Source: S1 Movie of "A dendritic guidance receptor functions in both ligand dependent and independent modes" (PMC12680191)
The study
The authors look at how the PVD mechanosensory neuron builds and keeps its branched dendrites. PVD carries the transmembrane receptor DMA-1, which binds a three-part ligand complex (SAX-7, MNR-1, LECT-2) from surrounding tissues. They engineered a dma-1 (non-binding) allele with three amino acid changes in the extracellular domain, designed to stop ligand binding.

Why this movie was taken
To follow living dendrites over time in both genotypes. Top panel: wild-type; bottom panel: dma-1 (non-binding). Both are L4 animals anaesthetised with levamisole, filmed by spinning-disk confocal near the region 150 μm anterior to the PVD cell body. PVD is labelled with a myristoylated fluorescent membrane marker (GFP or mCherry; which is not stated for this movie), shown dark on a light background. Frames are maximum-intensity z-projections, 2 min apart, 0 to 20 min (11 frames). Anterior is left, dorsal is up. Green and magenta carets are author annotations pointing to places of interest. Scale bar 50 μm.

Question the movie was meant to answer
How do dendritic tips behave over 20 minutes in each genotype, and do the two differ?

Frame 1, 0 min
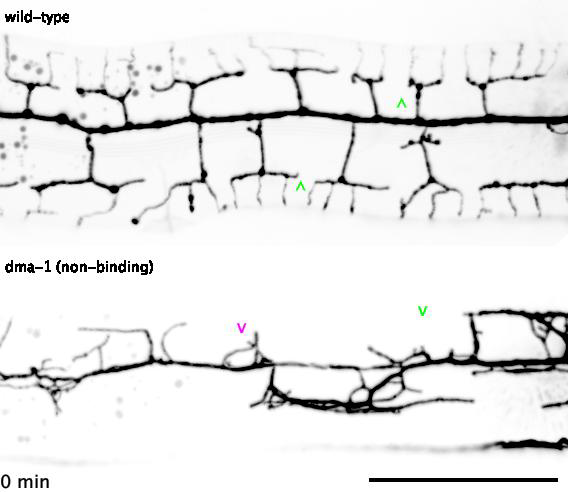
PVD spreads a single dendritic tree under the skin to sense harsh touch. In wild-type, a primary dendrite runs along the body, secondary branches climb dorsally and descend ventrally, tertiary branches turn to run lengthwise, and quaternary branches continue toward the muscle-covered edges, forming "menorahs". From other work, SAX-7 and MNR-1 in the skin, with muscle-derived LECT-2, mark these paths [PMC5079751]. DMA-1 on the dendrite binds the complex, and the receptor's signalling machinery promotes actin assembly, so branches grow and stabilise where the ligand lies. The non-binding allele asks what tips do when the receptor is present but should not be able to read that map.

The wild-type arbor is already well built: most secondaries end in a T-shaped tertiary, fine quaternaries rise from many of them, and gaps separate several neighbouring menorahs, consistent with self-avoidance. Short side twigs on one ventral secondary suggest that branching is still being explored.

The mutant neuron still makes branches, but fails to place them. Its main process is kinked, neurites run together in thick tangles and loops, and ordered menorahs are missing, although two dorsal stems, one anterior and one posterior, each meet a lengthwise branch. Branch formation thus seems separable from ligand-guided patterning. Whether these tips are growing or retracting cannot be told from one frame.

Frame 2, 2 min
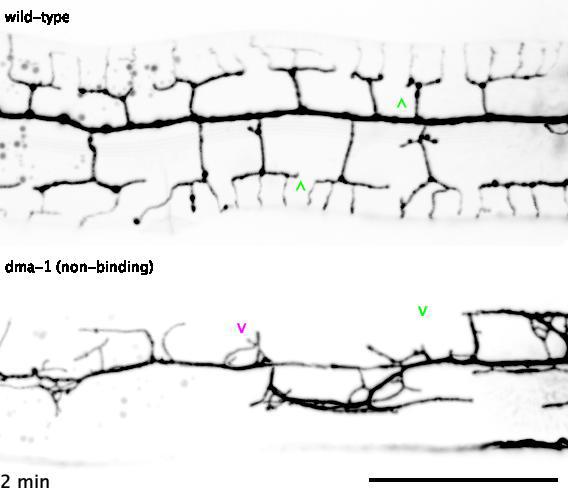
Both neurons largely hold their branches over these two minutes, so neither genotype is remodelling its whole arbor at this pace. In wild-type, the secondary stems and tertiary arms keep their junctions and the gaps between menorahs stay open. The short twigs on the ventral secondary also persist, with only slight shifts in shape. The tertiary end beside the dorsal caret may have put out a small spur, but it is about a micron or less and needs later frames to confirm it.

The mutant's loops, bundles and lengthwise branches likewise remain, but small sites are active. Inside the loop beside the magenta caret, a bud on the main process lengthens by about 1–1.5 µm into a distinct twig. On the anterior lengthwise branch a compact knot appears, nearly doubling the local membrane signal. In developing wild-type PVD, such swellings are rich in F-actin and tend to come just before a new filopodium [PMC8290545], so this is a candidate branch site. Disordered branches can therefore last at least minutes despite the predicted loss of ligand binding. Existing cytoskeleton or other adhesions probably support them.

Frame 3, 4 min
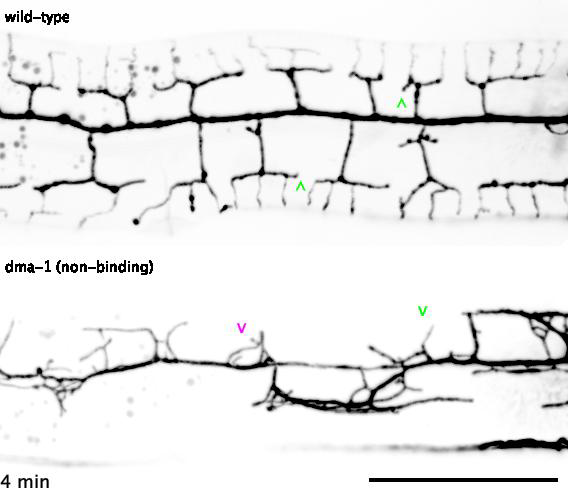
The mutant PVD neuron can still drive fast outgrowth: beside the green caret, a short stub on the main process has sent out a thin new branch about 6 µm long, heading dorsally into empty territory. That is roughly 3 µm/min averaged over the interval, fast enough to suggest actin-driven protrusion, although actin is not labelled here. So loss of ligand binding does not stop a tip from starting and extending; whether it can hold this ground is the next test.

The anterior mutant arbor is protruding too. The knot on the lengthwise branch has sprouted a fine twig of about 2.5 µm, aimed at the Y-shaped branch below it, whose posterior arm is shortening. Just posteriorly, a faint rung about 2.5 µm long now spans the gap between the dorsal stem and its curved neighbour, and a spur of about 2 µm rises from the main process beside the Y. The shared posterior shift of these branches is body movement rather than growth.

In wild-type, the spur suspected at 2 min is now clearer: the tertiary end beside the dorsal caret has lengthened by about 1–2 µm, bending toward the primary dendrite. Its neighbours hold still, so growth there is local.

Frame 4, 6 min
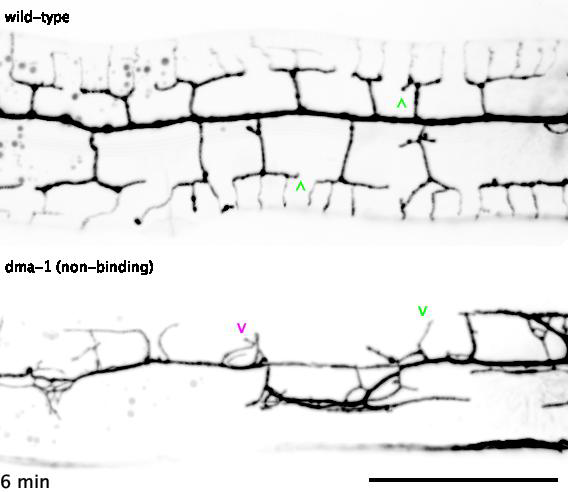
The mutant's sister dendrites now meet and part. The fine twig growing down from the anterior lengthwise branch reaches the top of the Y-shaped branch, making a thin bridge to the main process, while the Y's posterior arm has shrunk to a nub. The rung that joined the dorsal stem to its curved neighbour at 4 min is gone, so that link lasted no more than about four minutes. In wild-type PVD, contact between sister dendrites triggers retraction [PMC6605669]; the same response may act here, though a failed filopodium would look alike.

Other mutant tips extend. The anterior ventral tangle sends out a fine tip about 2–2.5 µm longer than before, the twig inside the magenta-caret loop gains about 2.5 µm, and the lengthwise dorsal branch advances anteriorly by about 2.5 µm, all after allowing for the anterior body shift. The green-caret branch slows, adding only about 1 µm, or 0.5–0.7 µm/min against about 3 µm/min before; less net actin assembly or limited membrane supply could explain it. Not yet retracting does not mean it is anchored.

In wild-type, the dorsal-caret spur and the ventral-caret tip hold.

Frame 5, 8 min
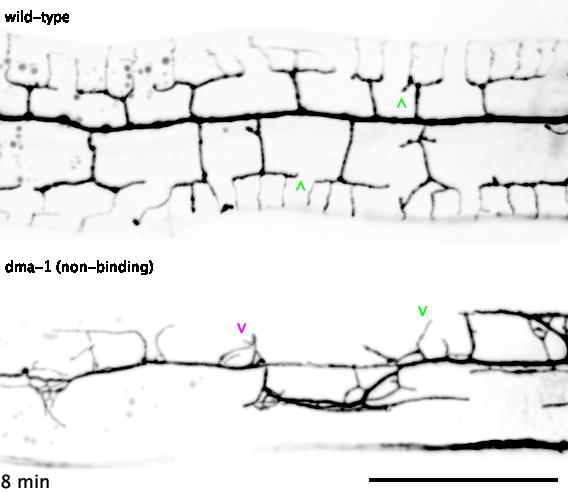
The mutant PVD neuron starts a second outgrowth near the green caret while the first one stalls. Between the green-caret branch and the next dorsal stem, a stub of about 2 µm becomes a slender upright twig nearly 5 µm long, so it grew at roughly 1.5 µm/min. The earlier branch stays near 7 µm, supporting the idea that protrusion comes in short bursts and then pauses. At the anterior ventral tangle the new fine tip advances a further 3 µm, and a twig running along the main process above the tangle gains about 2 µm posteriorly. These tips probably rely on actin assembly that can start without ligand engagement, though the movie cannot show whether mutant DMA-1 itself drives it.

The bridge between the lengthwise branch and the Y has already parted, leaving a gap of about 1 µm after at most four minutes of contact. Contact-triggered retraction could explain it, so some self-avoidance may survive without ligand binding. The side twig near the magenta caret looks fainter, perhaps an early retraction.

In wild-type, both caret tips keep their lengths, but the small upper side twig on the ventral secondary collapses by about 1 µm, so tips are still being withdrawn here too.

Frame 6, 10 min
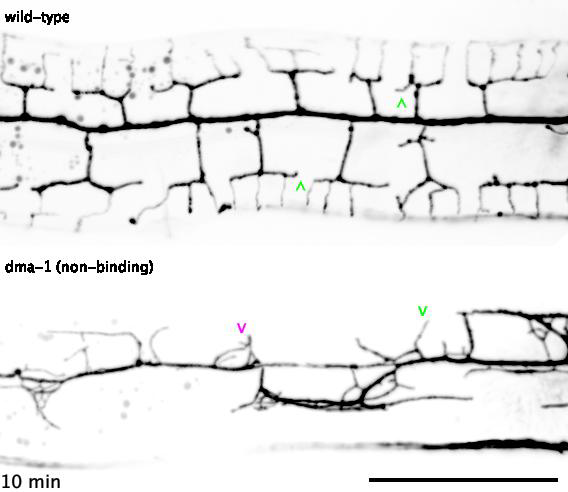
The mutant PVD neuron both extends and loses ground in this interval. In the anterior arbor, the gap in the broken bridge widens from about 1 to about 1.5–2 µm as the twig hanging from the lengthwise branch draws back toward its origin. The small hooked twig above the ventral tangle also loses about 1–2 µm. Sister-dendrite contact could have started the first retraction, but the hook lies in open territory, so contact is not the only route to loss.

Elsewhere, after allowing for the anterior body shift, the tip at the anterior end of the ventral bundle and the oblique twig anterior to the green caret each gain about 2 µm, the latter through a new upturned end. A spur of about 2 µm rises from the thin link between the upright twig and the next dorsal stem. A faint bud also appears on the ventral side of the main process, between the curved anterior neighbour and the magenta-caret tree. The green-caret branch holds its length and the upright twig stays close to its height, so new outgrowths can pause for minutes without collapsing.

In wild-type, the dorsal-caret spur resumes growth, adding about 1.5–2 µm anteriorly, while most other tips hold. Intermittent growth therefore occurs in both genotypes.

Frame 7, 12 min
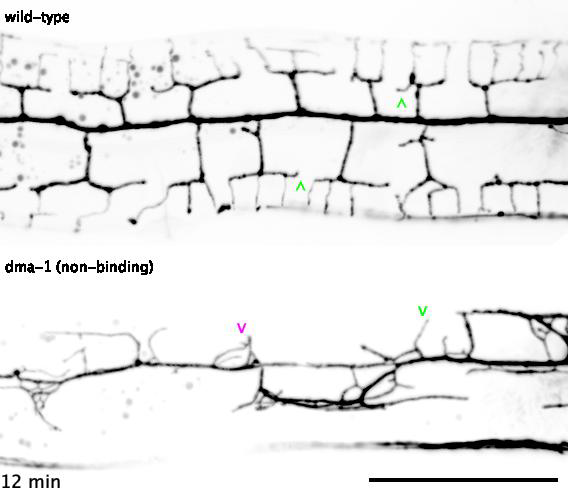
The mutant PVD neuron now shows a clear growth-to-retraction switch. The oblique dendrite anterior to the green caret, which had been extending, loses about 2 µm along with its upturned end, and its shortened tip again looks swollen. At about 1 µm/min, this fits net actin disassembly or contractile pulling, with membrane drawn back into the tip, probably because the tip found no anchoring ligand contact. The tip ends in open territory, so touching a sister dendrite is a less likely cause. The long branch running posteriorly from the ventral bundle also shortens by about 1 µm, and the twig hanging from the anterior lengthwise branch withdraws to a stub of about 1 µm.

Other tips in the same cell grow. The bud on the ventral side of the main process reaches about 2 µm and carries a swelling, in wild-type PVD a common forerunner of extension [PMC8290545]. The upright twig posterior to the green caret gains about 1–1.5 µm and hooks at its end, while the green-caret branch holds its length. Growth and loss are therefore decided tip by tip rather than by a cell-wide collapse.

In wild-type, the posterior tertiary tip of the anterior ventral menorah may gain about 1 µm. The dorsal-caret spur pauses, and most other tips stay put.

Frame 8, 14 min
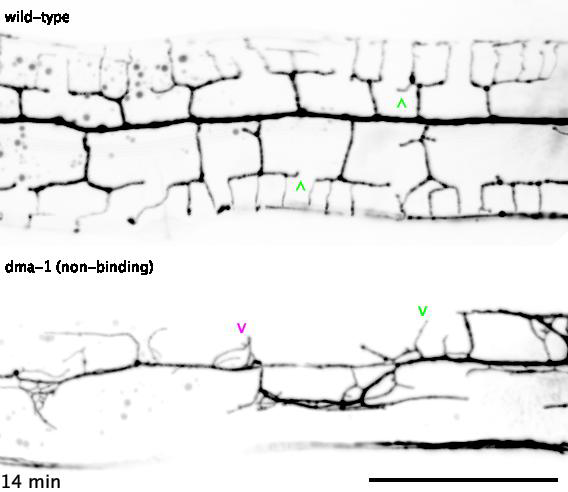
The mutant PVD neuron spends this interval mostly in pause, and no long branch visibly advances or collapses. The green-caret branch still holds near 7 µm, about ten minutes after it burst out, so a new dendrite can persist for some time despite the predicted loss of ligand binding. Residual adhesion or a stable cytoskeletal core might support it. The oblique branch that had just retracted also stops, keeping its swollen tip, so retraction, like growth, seems to come in bursts.

Small tips stay active. The young twig on the ventral side of the main process lengthens from about 2 to 3 µm, the twig at the anterior end of the ventral bundle gains about 1 µm, and a faint new arm of about 3 µm leaves the curved anterior dendrite. Meanwhile the twig hanging from the lengthwise branch shrinks to a bud, the side twig near the magenta caret becomes shorter, and a tiny spur between the upright twig and the next dorsal stem nearly disappears. A knob on the loop beneath the green-caret branch may be a new bud, but needs confirmation.

In wild-type, the tips at both carets hold, and the far-anterior menorahs only shift with the body.

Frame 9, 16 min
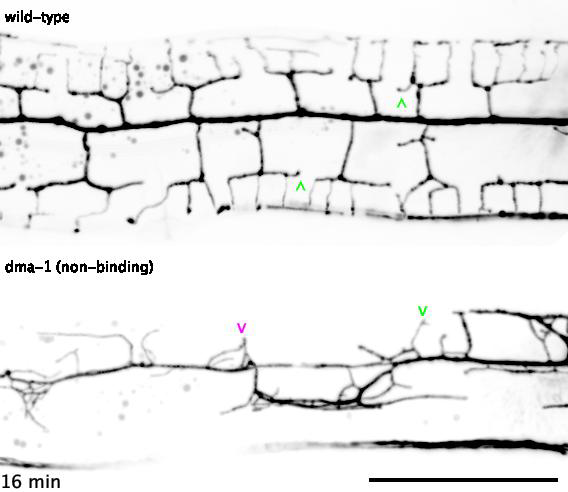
The mutant PVD neuron makes its largest single advance of this interval on the ventral side of the main process. The young twig anterior to the magenta-caret tree doubles from about 3 to 6 µm, roughly 1.7 µm/min, and bends to run anteriorly alongside its parent. Its course of bud, swelling and then rapid extension matches the swelling-then-filopodium sequence described in wild-type PVD [PMC8290545], which suggests that this growth programme works without ligand binding.

Loss continues in parallel. The side twig near the magenta caret has now withdrawn almost completely, and the last bud of the hanging twig on the anterior lengthwise branch is gone, so two young branches have been fully eliminated within minutes.

At the green caret, the branch that held near 7 µm for about ten minutes now carries a side arm of 1–2 µm at its tip. The stalled tip was therefore still able to protrude, probably testing a new direction. The upright twig beside it keeps its height but curls further and thickens at its end. The retracted oblique branch remains paused, and the knob on the loop persists without growing.

Wild-type tips at both carets hold their lengths.

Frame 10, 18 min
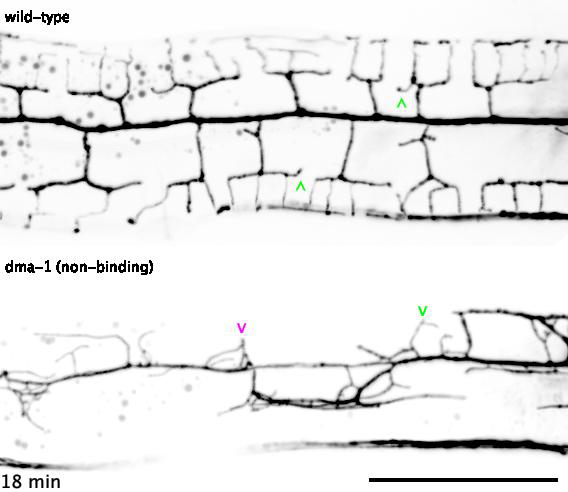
The mutant PVD neuron turns the tip fork at the green caret into a real branch. The posterior arm grows from between 1 and 2 µm to about 4 µm, a little over 1 µm/min, while the other arm remains no more than a nub. The tip has therefore resumed growth by turning sharply instead of lengthening dorsally. The neighbouring upright twig does much the same: its curled end opens into a posterior arm about 1–1.5 µm longer. In the anterior arbor, the posterior arm of the Y-shaped branch, which had shrunk to a nub, regrows by about 3–4 µm, after allowing for body shift, so retraction does not retire a site for good. The ventral twig that had just doubled in length now pauses.

These lengthwise turns resemble tertiary formation, which ligand stripes normally guide. Residual binding, another skin cue or chance could explain them; three tips cannot decide. Renewed actin assembly probably drives the growth.

The retracted oblique branch and the long posterior-running branch hold their lengths. In wild-type, the ventral-caret tip may turn slightly dorsally, by about 1 µm, and the dorsal-caret spur stays put.

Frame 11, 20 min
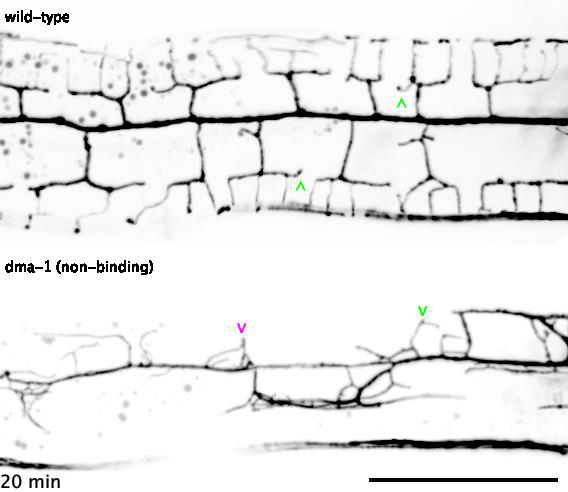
The mutant PVD neuron keeps driving its newest turn. The upright twig posterior to the green caret extends its lengthwise arm from about 2.5 to nearly 5 µm, roughly 1 µm/min, bringing the tip within about 2 µm of the next dorsal stem. The movie ends before showing whether it meets or avoids this sister dendrite. The green-caret branch's arm stalls at about 4 µm, while the Y's regrown arm in the anterior arbor gains about 2 µm posteriorly. The twig inside the magenta-caret loop loses about 2 µm, so retraction continues to the end. The oblique branch and long posterior-running branch hold.

In wild-type, the anterior ventral menorah's posterior tertiary tip may gain about 1 µm; the caret tips pause.

Over 20 minutes, tips in both genotypes grow in bursts and pauses, so ligand binding seems dispensable for outgrowth but important for placement. Other work supports a growth role for ligand-free DMA-1, with ligand contact limiting retraction and further growth [PMC13246438]; the movie cannot show which receptor drives its tips. The mutant shows more and larger tip movements here, but one animal per genotype and a more complete wild-type arbor limit that comparison.

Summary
PVD builds its touch-sensing tree by extending dendrite tips and keeping those that are suitably placed. From other work, DMA-1 binding to SAX-7, MNR-1 and LECT-2 guides this, and the receptor recruits actin machinery. The wild-type neuron kept its menorahs for 20 min. Its clearest growth was a spur at the dorsal caret that lengthened between 2 and 10 min, then paused; one tiny side twig on a ventral secondary collapsed by 8 min.

The non-binding neuron kept its tangles and bundles, while many thin tips remained active. At the green caret, a branch shot out about 6 µm by 4 min, paused near 7 µm, forked at 16 min and grew a side arm by 18 min. Its neighbour rose by 8 min, curled, and sent an arm posteriorly by 20 min. The anterior tangle sent out a fine branch from 4 to 10 min, and a ventral twig on the main process budded at 10 min and doubled to about 6 µm by 16 min. Other tips lost ground: a twig from the lengthwise dorsal branch sprouted by 4 min, touched the branch below at 6 min, parted by 8 min and was gone by 16 min; an oblique twig shortened at 12 min; the side twig at the magenta caret had all but gone by 16 min. Tips therefore still grow, pause and retract when ligand binding is predicted to be lost, but the arbor lacks order.

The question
The movie answers partly. Tips in both genotypes grow in bursts and pause. Growth runs through the whole movie in the mutant, at several separate sites, and is modest in wild-type (2 to 10 min at the dorsal caret). Retraction is repeated in the mutant, including the complete loss of young twigs, and slight in wild-type (about 1 µm in one side twig, 6 to 8 min). In this pair, more mutant tips move, they travel farther and they turn more, so losing binding does not silence them. This agrees with other work in which late L4 wild-type dendrites are nearly static while ligand mutants keep growing and retracting [PMC13246438]. Whether rates differ between genotypes cannot be settled here: there is one animal per genotype, the wild-type arbor is nearly complete, the bodies drift, and short fine tips can fade from focus.

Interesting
1. Two neighbouring mutant tips rose dorsally and then turned posteriorly (16 to 20 min). A lengthwise skin cue, such as residual ligand binding or another adhesion system, may still steer them. The turns are clear; a shared cue is a guess from two tips. Test: measure turn angles against labelled SAX-7, with and without *sax-7* or *mnr-1*.

2. The mutant arbor holds persistent bundles, yet two fine contacts between sister dendrites were brief: a rung seen only at 4 min, and a bridge seen only at 6 min whose twig then withdrew completely by 16 min. Contact repulsion may work on young tips but not on established bundles, or the links may simply have failed. Confidence is high that both were short-lived, low for the cause. Test: film many contacts at faster intervals, with and without UNC-6/UNC-40 signalling, which is implicated in PVD self-avoidance [PMC6605669].

3. Two mutant twigs were foreshadowed by a compact swelling: a knot at 2 min before the descending twig at 4 min, and a swollen bud at 12 min before the ventral twig's burst at 16 min. In wild-type PVD, F-actin-rich swellings made by the WAVE complex precede filopodia [PMC8290545], so this step may not need ligand. The sequence is clear in these two; actin was not seen. Test: film F-actin in non-binding and *dma-1* null animals to learn whether the unbound receptor sustains the swellings.

